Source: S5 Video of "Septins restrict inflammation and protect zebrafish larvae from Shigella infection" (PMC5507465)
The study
The authors inject Shigella flexneri into the hindbrain ventricle of living zebrafish larvae and test what septins, a family of cytoskeletal proteins, do during infection, by knocking them down with morpholinos.

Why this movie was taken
It is the Sept15-knockdown half of a pair; the other movie shows a control-morpholino larva. Sept15 is a zebrafish ortholog of human SEPT7. The larva is lyz:dsRed (neutrophils red), injected as an embryo with Sept15 morpholino and infected at 3 days post fertilization with a low dose (0.5-3.0 x 10^3 CFU) of GFP-expressing S. flexneri M90T (bacteria green). Whole-animal fluorescent stereomicroscopy, one image every 15 min for about 45 h. Three panels appear to show the same view: green, red, and both merged. The white outline is not explained, but presumably traces the larva. The clock gives hours:minutes post infection (hpi), from 00:15 to 44:30. No scale bar is visible.

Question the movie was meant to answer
In a larva depleted of Sept15, how do the amount and location of the bacteria and of the neutrophils change over time, if at all?

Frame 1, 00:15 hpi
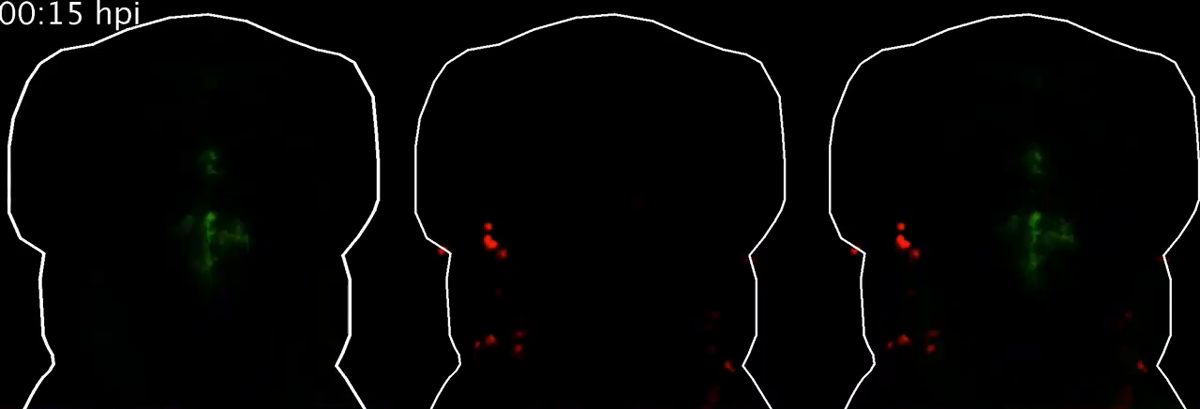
Shigella has just been placed in the fluid-filled hindbrain ventricle of a larva whose defence rests on innate immunity, since adaptive immunity is not yet functional at 3 days. In other zebrafish work, macrophages and neutrophils migrate into the infected ventricle and engulf Shigella, with neutrophils doing much of the killing. Septins are GTP-binding proteins that assemble into filaments; in cultured cells they can cage cytosolic Shigella and restrict its proliferation. Lowering Sept15 throughout the larva tests whether the host still balances bacterial growth against neutrophil supply and inflammation, though the movie cannot say which cells need the septin.

At 15 minutes the inoculum is small and confined. Faint GFP bacteria lie along the brain midline with short lateral extensions, as expected for bacteria spread through the ventricle, and a weaker patch farther forward probably marks fluid-borne spread into a connected ventricle. The lyz:dsRed neutrophils have not responded: the few visible sit singly or in small clusters at the sides of the head and farther back, none overlapping the bacteria. Recruitment requires sensing, signalling and migration, so their absence this early says nothing yet about Sept15. Macrophages are unlabelled and could already be engaging bacteria unseen.

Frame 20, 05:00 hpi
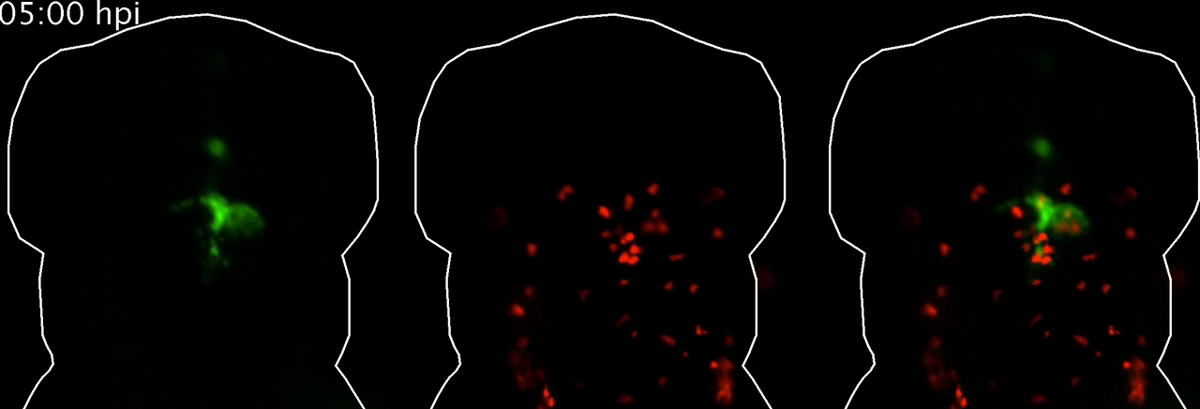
The Sept15-depleted larva can mount a neutrophil response, but Shigella is gaining ground at the same time. The first one or two neutrophils appear faintly at the rear edge of the infected lateral lobe from about 01:00, are distinct there by 01:30, and begin to overlap bacteria at about 02:15 to 02:30. Arrival then speeds up, and between 04:15 and 05:00 dozens appear in and behind the hindbrain, probably drawn from blood and nearby tissue by bacterial products and host chemokines. So knockdown has not abolished neutrophil migration; whether it slows or exaggerates it needs the control larva.

GFP signal rises steadily, most simply through bacterial multiplication, though more GFP per bacterium could contribute. It concentrates at the front of the hindbrain ventricle and in one lateral lobe, while the forward patch becomes compact and brighter. The rear midline streak breaks up and shrinks just where neutrophils cluster, which suggests local engulfment and killing. Bacterial displacement is also possible, and overlap at this resolution cannot prove uptake.

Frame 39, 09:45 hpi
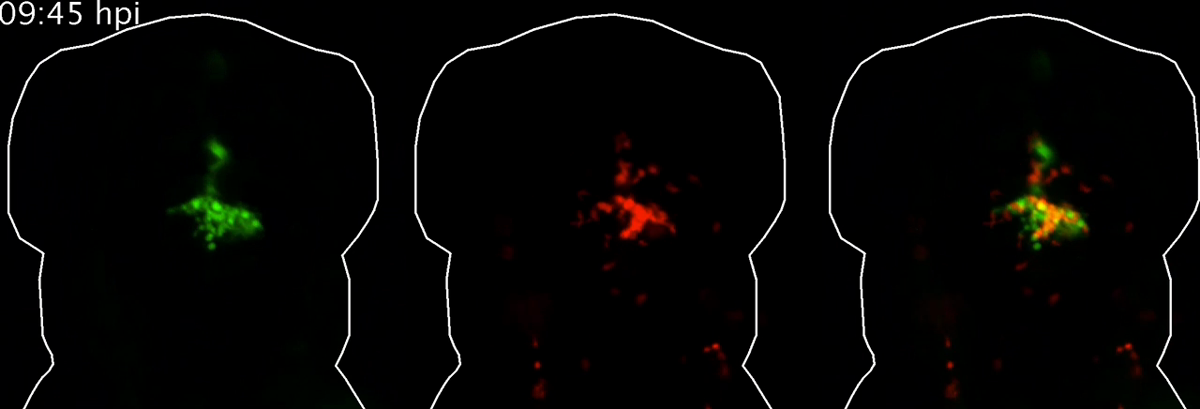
The neutrophils of the Sept15-depleted larva have converged from a scattered influx into one dense cluster on the bacteria. They mass just behind the main Shigella focus by 05:45, then move onto it by 06:30 and stay there. Meanwhile the tissue behind the hindbrain empties of neutrophils, so much of this gathering is probably redistribution of cells already nearby. It resembles neutrophil swarming, which in other infections is amplified by signals such as leukotriene B4 from the first arrivals. From about 09:00 some neutrophils also advance along the midline, reaching the forward bacterial patch by 09:45. Directed migration therefore still works.

Shigella is confined but not cleared. Its GFP stays within much the same area, while the smooth signal becomes bright grains and the rear streak disappears. Grains are expected if phagocytes pack bacteria together, though microcolonies could look similar; those outside the neutrophil signal might lie in unlabelled macrophages. The forward patch lengthens back toward the main focus, so growth and killing may be roughly balanced for now.

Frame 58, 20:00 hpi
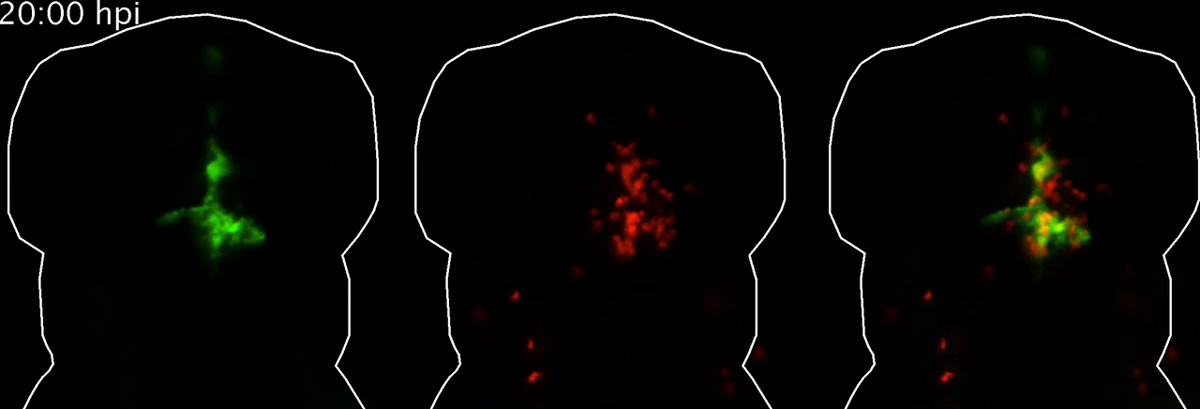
The neutrophil swarm of the Sept15-depleted larva loosens without clearing Shigella. Neutrophils are still tightly packed on the main bacterial focus at 10:30, but by 11:15 many are dispersed along the midline, some near the faint signal at the front of the brain. By 20:00 they form separate clumps over both the main focus and the forward patch. Several swarms following several bacterial sources would explain this, as would fading of the signals that held the first swarm together; neutrophil death could contribute, but no loss of individual cells can be followed.

Shigella first loses a little ground, its GFP dipping by about 15% between 10:15 and 12:00 as the packed grains separate, which suggests partial killing. The loss does not last: by 18:30 the forward patch has a bright, compact core and joins the main focus, a side arm is more continuous, and by 20:00 total GFP exceeds its earlier peak. The grains blur into smoother signal, perhaps because bacteria multiply outside phagocytes or escape dying ones, though focus could also soften them. The clock jumps from 12:45 to 18:30, so the timing of this regrowth is unknown. The balance now seems to tilt modestly toward bacterial survival.

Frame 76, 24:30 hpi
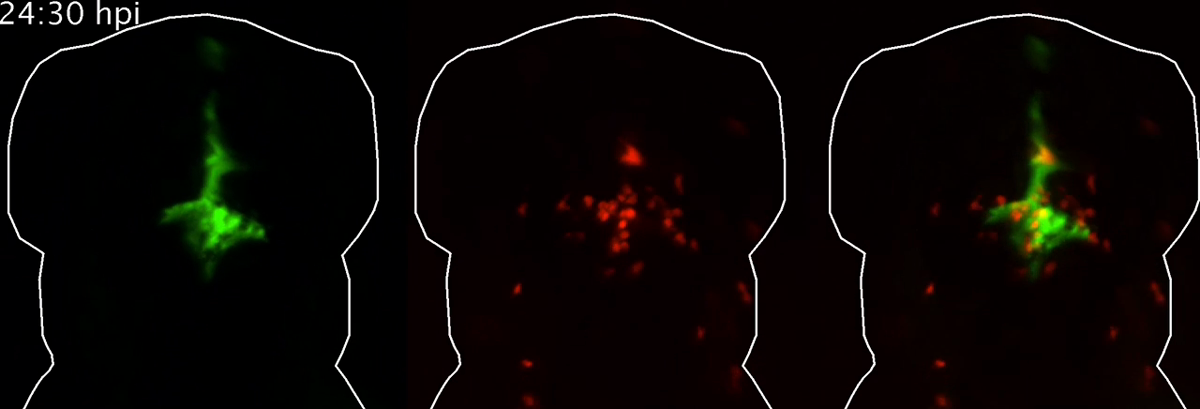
Shigella now outpaces the neutrophils of the Sept15-depleted larva. The GFP signal strengthens steadily through the whole interval, by nearly half in total, and by 24:30 a thick, continuous band joins the main hindbrain focus to the former forward patch and tapers farther forward along the midline. Because the signal grows along the same midline and side arms, bacteria are probably multiplying and spreading through ventricular space, although invasion of the lining cells would look similar here.

The neutrophil clumps thin, most clearly between 22:15 and 23:00, leaving scattered cells over the main focus and one compact clump on the forward band. Many cells that were elongated around 20:45 to 22:15 look rounder by 24:30, which could mean arrest on bacteria or early death. Shigella can kill phagocytes, but departure or movement out of focus could also lower local numbers. A few neutrophils remain along the flanks, so the supply is not visibly exhausted. The raised neutrophil-channel background at 24:30 makes brightness unreliable, so the thinning rests on cell distribution.

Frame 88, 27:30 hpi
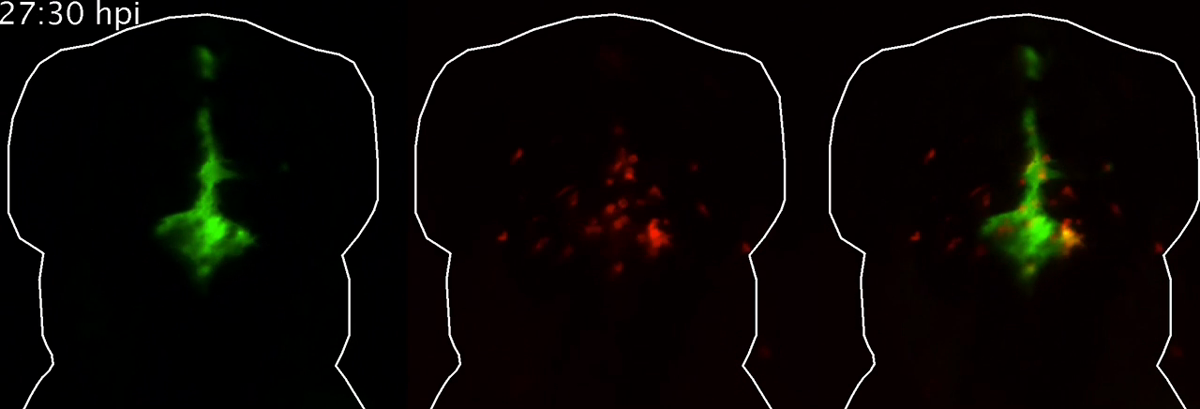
The neutrophils of the Sept15-depleted larva can still swarm, but only locally and without containing Shigella. From about 26:00 they gather at the tip of one side arm of the main focus. By 26:30 they form a dense knot overlapping GFP there, and it persists to 27:30 as the arm becomes shorter and blunter, consistent with local uptake or killing. A fresh cue from bacteria or dying cells probably drew them. Meanwhile the compact forward clump breaks into separate cells. Many neutrophils are elongated and change position again, so the rounding at 24:30 was not widespread death.

Elsewhere Shigella keeps growing: the main focus fills into a more solid mass and the patch at the front of the brain brightens. From about 26:00 a faint GFP spot sits with neutrophil signal well outside the ventricle, possibly a phagocyte holding bacteria, though signal bleed-through is possible. Flank neutrophils dwindle, nearly gone by 27:30; inward recruitment or a shrinking supply could explain this.

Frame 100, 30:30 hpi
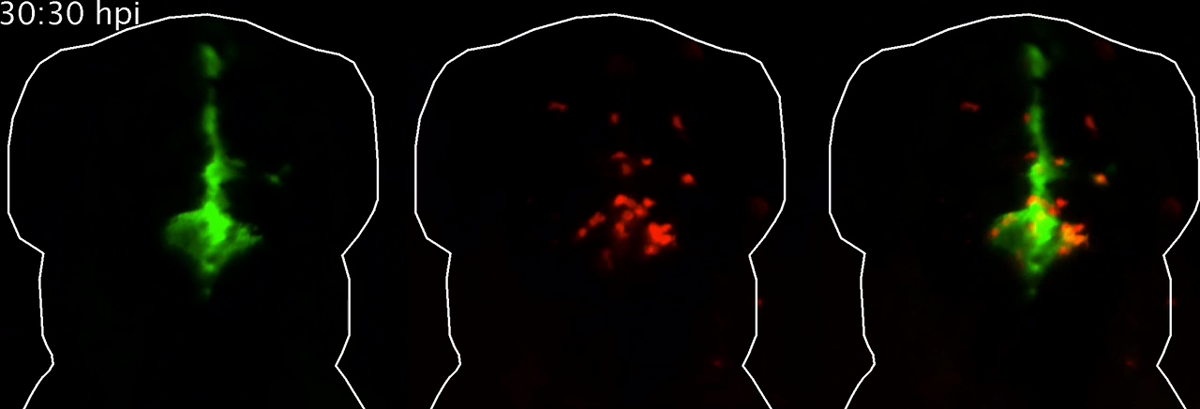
The neutrophils of the Sept15-depleted larva draw in around the main Shigella focus but do not contain it. Cells on one flank move inward between 28:00 and 29:30, and by 30:30 neutrophils line the edge of the focus and its narrow forward exit. Fewer remain on the forward band. The knot on the side arm lasts all three hours, yet GFP there persists, which weakens the earlier suggestion of local killing. Dead-cell signals as well as live bacteria could hold it together.

Shigella keeps growing: total GFP rises by more than a quarter in three hours, as the core of the main focus brightens, the forward band thickens and the patch at the front of the brain strengthens. Growth thus still exceeds killing. Neutrophils mostly meet the mass at its margin, perhaps because it is too large to engulf, though overlap gives no depth.

The GFP spot outside the ventricle remains without neutrophil signal from 28:00 to 29:00, so bleed-through cannot explain it. It probably marks bacteria in tissue or an unlabelled macrophage. It brightens by 30:00, and at 30:30 a neutrophil beside it overlaps GFP, consistent with uptake. Other elongated neutrophils farther forward still migrate.

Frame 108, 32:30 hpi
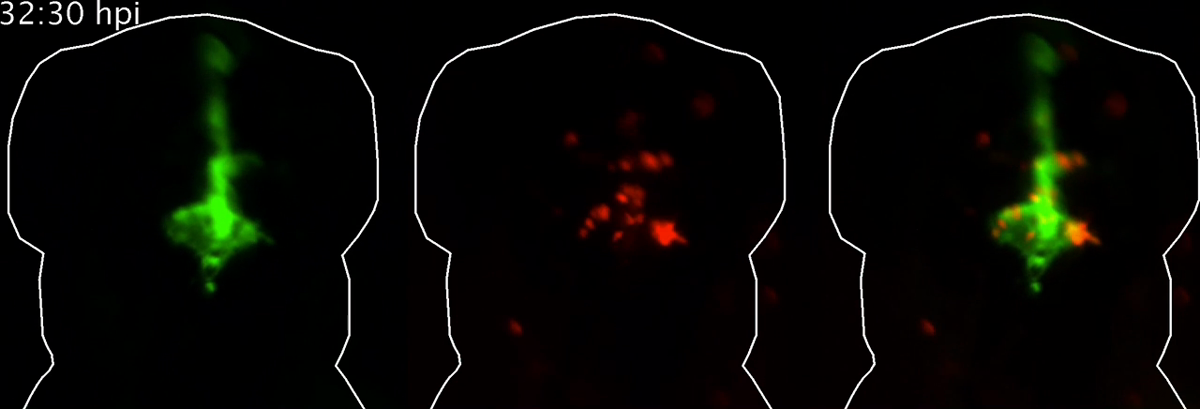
The neutrophils of the Sept15-depleted larva form a second local cluster without dislodging Shigella. From about 31:30 several gather on the side arm of the forward band, and by 31:45 they form a compact group that persists to 32:30. The neutrophil that overlapped the outlying GFP spot appears to move inward and join them, while that spot fades from view by about 31:30. It may have engulfed and digested those bacteria, but dispersal or focus drift, which also blurs the forward band, could hide them. The older knot remains in place.

Shigella continues to gain: total GFP rises by roughly 15% in two hours. The outline of the main focus barely changes, so most of the gain lies in the column running forward from it. One lobe of the main focus looks hollower, with a brighter rim and strands toward the rear. Bacteria may be lining ventricular surfaces, or being lost from the lobe's interior; focus could contribute. Neutrophils still sit along that rim. A few neutrophils also appear farther back, one at the trunk by 31:15 and one nearer the head by 32:15, so supply is low but probably not exhausted.

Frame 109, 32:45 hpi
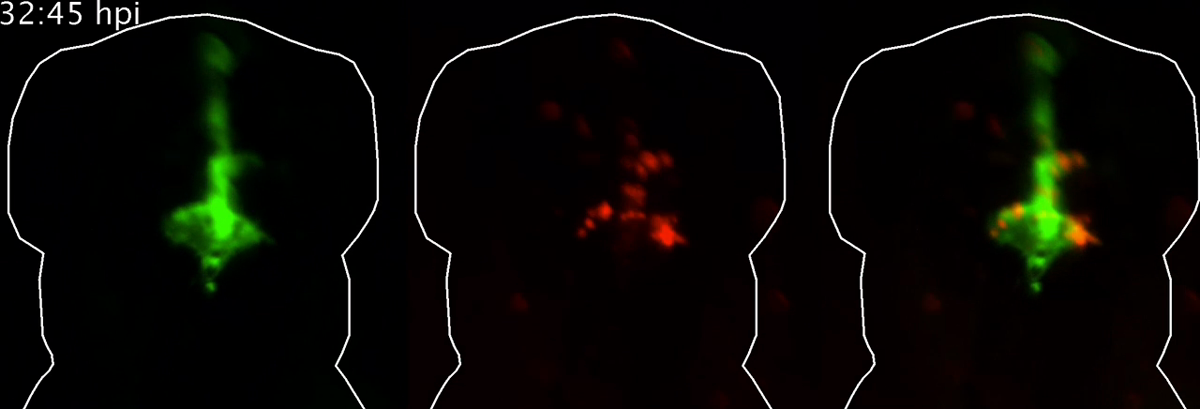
The neutrophils of the Sept15-depleted larva split into two behaviours: some are held on bacteria, while others still roam. The knot on the side arm and the chain of cells along the opposite lobe barely move in 15 minutes, as expected if cues from bacteria or dying cells retain them. The group on the forward band's side arm rearranges, and some fainter cells lie just ahead of it on the midline, possibly newly arriving or just surfacing into focus.

Beyond the infection, the neutrophil signals take up new positions: a flank cell is dimmer and slightly nearer the head, the one at the front of the brain lies closer to the midline, and two lie on one side of the forebrain while the cell on the other side has gone from view. In other zebrafish work, neutrophils crawl several micrometres per minute, so such shifts are plausible, but individuals cannot be matched across this gap, and some dimming is loss of focus.

Shigella's extent and brightness are essentially unchanged, so these movements bring no visible clearance.

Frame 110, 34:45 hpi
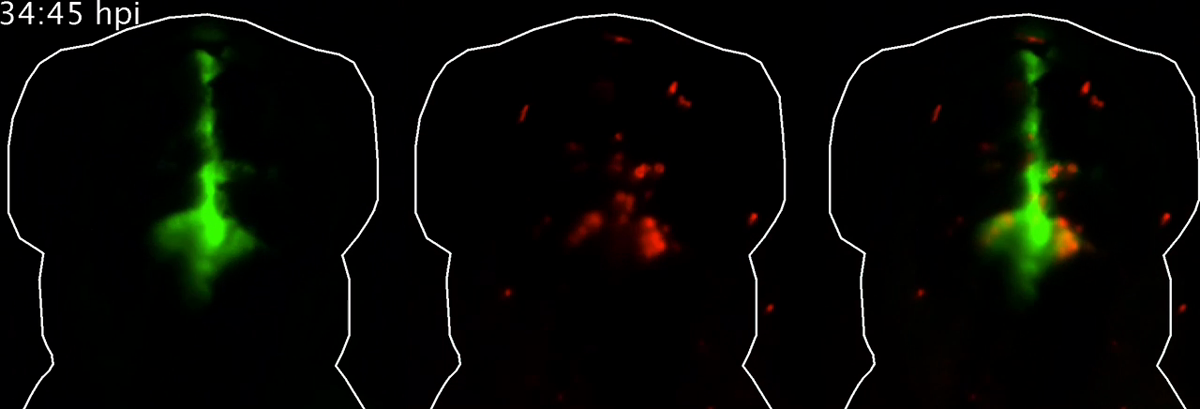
The Sept15-depleted larva still has free neutrophils to deploy, yet they are not displacing Shigella. Several sharply defined cells now lie outside the infection: a pair and a thin, elongated cell on opposite sides of the forebrain, one at the very front of the head, and others along the flanks. The elongated shape suits crawling. Some have probably migrated in, but the focal plane has also shifted, sharpening the forward band and blurring the rear, so others may simply have become visible. The earlier dwindling of flank neutrophils may therefore partly have been cells out of focus, which weakens the case for an exhausted supply.

The neutrophil clusters on both side arms and along the opposite lobe persist, so their retaining cues probably last for hours. Shigella still forms a continuous column from the main focus to the front of the brain, and total GFP is modestly higher, by about 7%, after this two-hour gap. The saturated core has enlarged even though blur should shrink it, so slow growth is likely. The hollow lobe looks smoother and wider, but blur prevents reading that as regrowth of the lobe itself.

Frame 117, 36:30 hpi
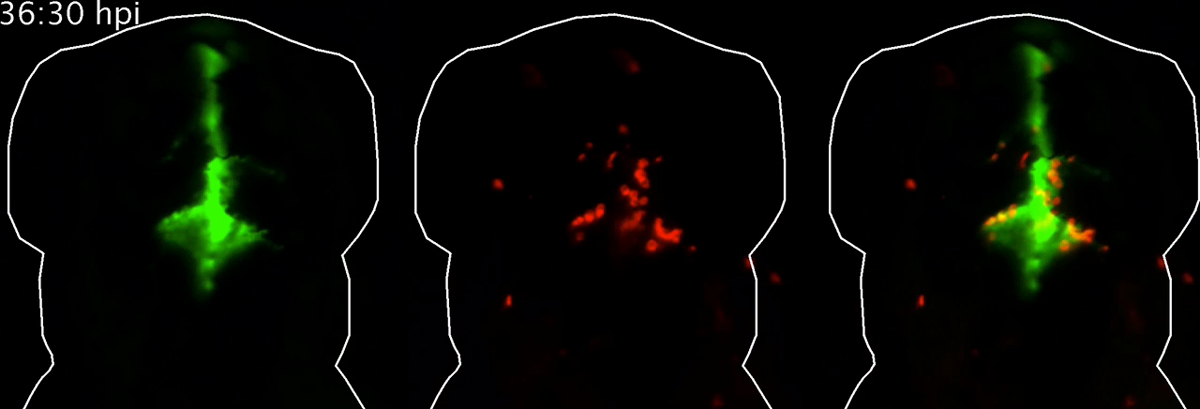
The neutrophils of the Sept15-depleted larva are mostly stationed at the surface of the Shigella mass, where they hold position without clearing it. As focus sharpens, the chain along one lobe and the knot on the opposite side arm resolve into separate, mostly rounded cells overlapping GFP at the margin. Such arrest would suit neutrophils feeding on bacteria, but overlap alone cannot prove uptake. More cells also line one side of the forward exit, and by 36:30 the outermost neutrophil on the forward side arm has nearly gone, so it may have moved inward to join them.

One forebrain neutrophil travels rearward until about 36:15, rounding as it goes, but stays outside the infection. Its path suggests patrolling or a weak cue rather than direct attraction.

Shigella keeps multiplying beneath them: the outline of the main focus barely changes, but its core brightens, the forward column thickens and total GFP rises by about 12%. The hollow lobe is distinct again, so its smoothness at 34:45 was blur rather than regrowth. Fine GFP strands now show beside the forward band, perhaps bacteria along ventricular folds, though focus may simply have revealed them.

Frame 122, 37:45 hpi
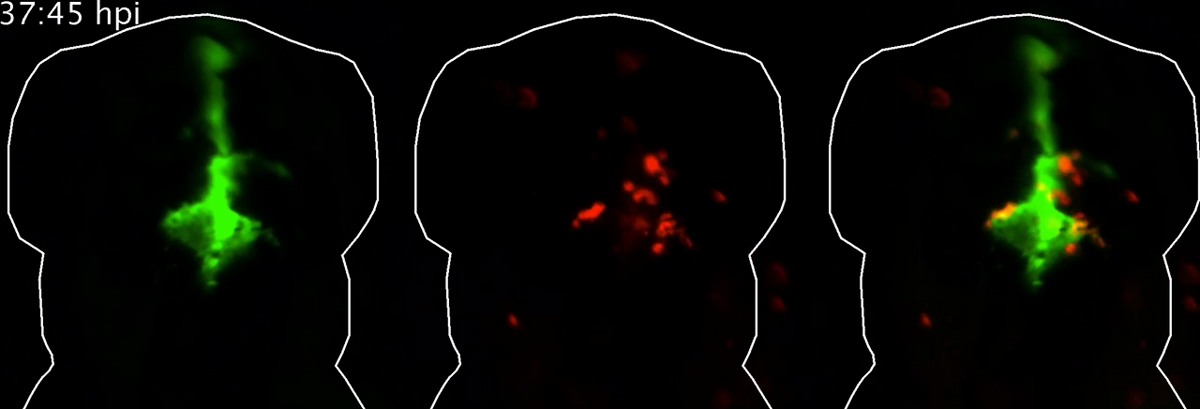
The neutrophils of the Sept15-depleted larva regroup around Shigella instead of simply holding position, as the 36:30 note implied. On one side of the forward exit they draw together into a compact clump by 37:00, and it persists to 37:45. Over the same period the long-lived knot on the side arm loosens into separate cells, some thin and elongated. Elongated neutrophils also appear between and outside the two clusters at 37:15 to 37:30, so some probably shift from one source of attractant to another, though 15-minute gaps prevent tracking. The chain along the opposite lobe stays and packs closer, so retention is local and reversible.

A small neutrophil beside the forward band overlaps a faint GFP spot away from the mass, consistent with engulfed bacteria.

Shigella's main focus keeps its outline, but total GFP creeps up by about 5% and a fine strand leading sideways from the forward exit becomes brighter, so growth continues slowly. Small dark gaps sharpen in the rear of the focus and beside the loosening knot; they could mark local clearance or unlabelled cells, but focus has moved toward this region and blurred the forward band.

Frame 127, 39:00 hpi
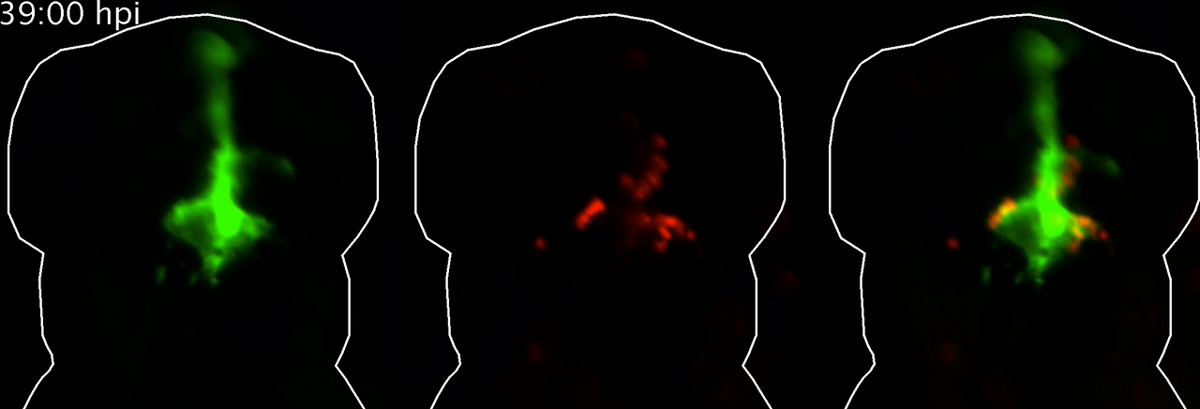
The neutrophils of the Sept15-depleted larva keep redistributing among local sites on the Shigella mass. The compact clump beside the forward exit proves short-lived: it loosens from 38:00 and becomes a line of fainter cells by 39:00. Several neutrophils appear across the centre of the mass at 38:30, and bright cells sit against the side-arm group by 38:45, so some probably moved between the two sites, reversing the earlier loosening there. The pair-like group on the opposite lobe stays put, suggesting a steadier retaining cue. A flank neutrophil advances in steps toward that lobe, so recruitment probably continues.

Shigella is not cleared. New GFP spots appear behind the same lobe from 38:15 and brighten by 39:00, without neutrophil signal over them. They may be escaping bacteria or bacteria inside unlabelled macrophages, although shifting focus, which blurs the forward neutrophils, could also reveal existing ones. The faint GFP spot beside the forward band and its neutrophil both vanish, which fits a cell carrying bacteria away or out of focus.

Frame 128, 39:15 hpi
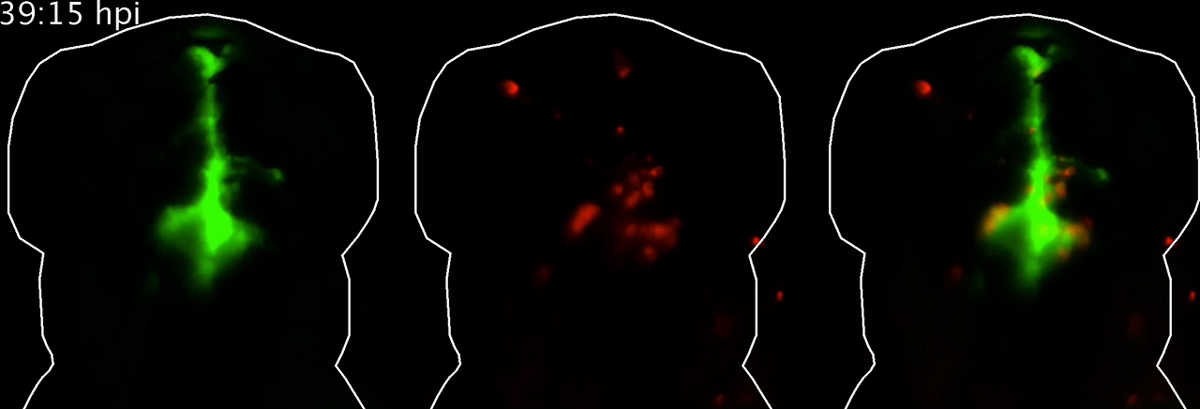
The Sept15-depleted larva's neutrophils probably changed little in these 15 minutes, because the focal plane has moved to the forward brain and mostly reveals cells that could already have been there. The faint line beside the forward exit resolves into a loose group of separate, mostly rounded neutrophils. Its dimness at 39:00 was therefore partly defocus, and the site remains occupied. Small neutrophil signals also overlap the forward band and the frontmost GFP patch, suggesting that a few cells contact Shigella far from the main swarm, while a bright rounded neutrophil in the forebrain lies away from visible bacteria. Both lobe clusters persist, though blurred.

The flank neutrophil that had been approaching the lobe is no longer there. A fainter one lies farther back, so either it reversed or this is another cell, which weakens the claim of continuing recruitment.

Shigella still occupies the midline from hindbrain to front. The GFP spots behind the lobe fade along with the blurred rear, so neither their appearance nor their loss establishes bacterial escape or killing.

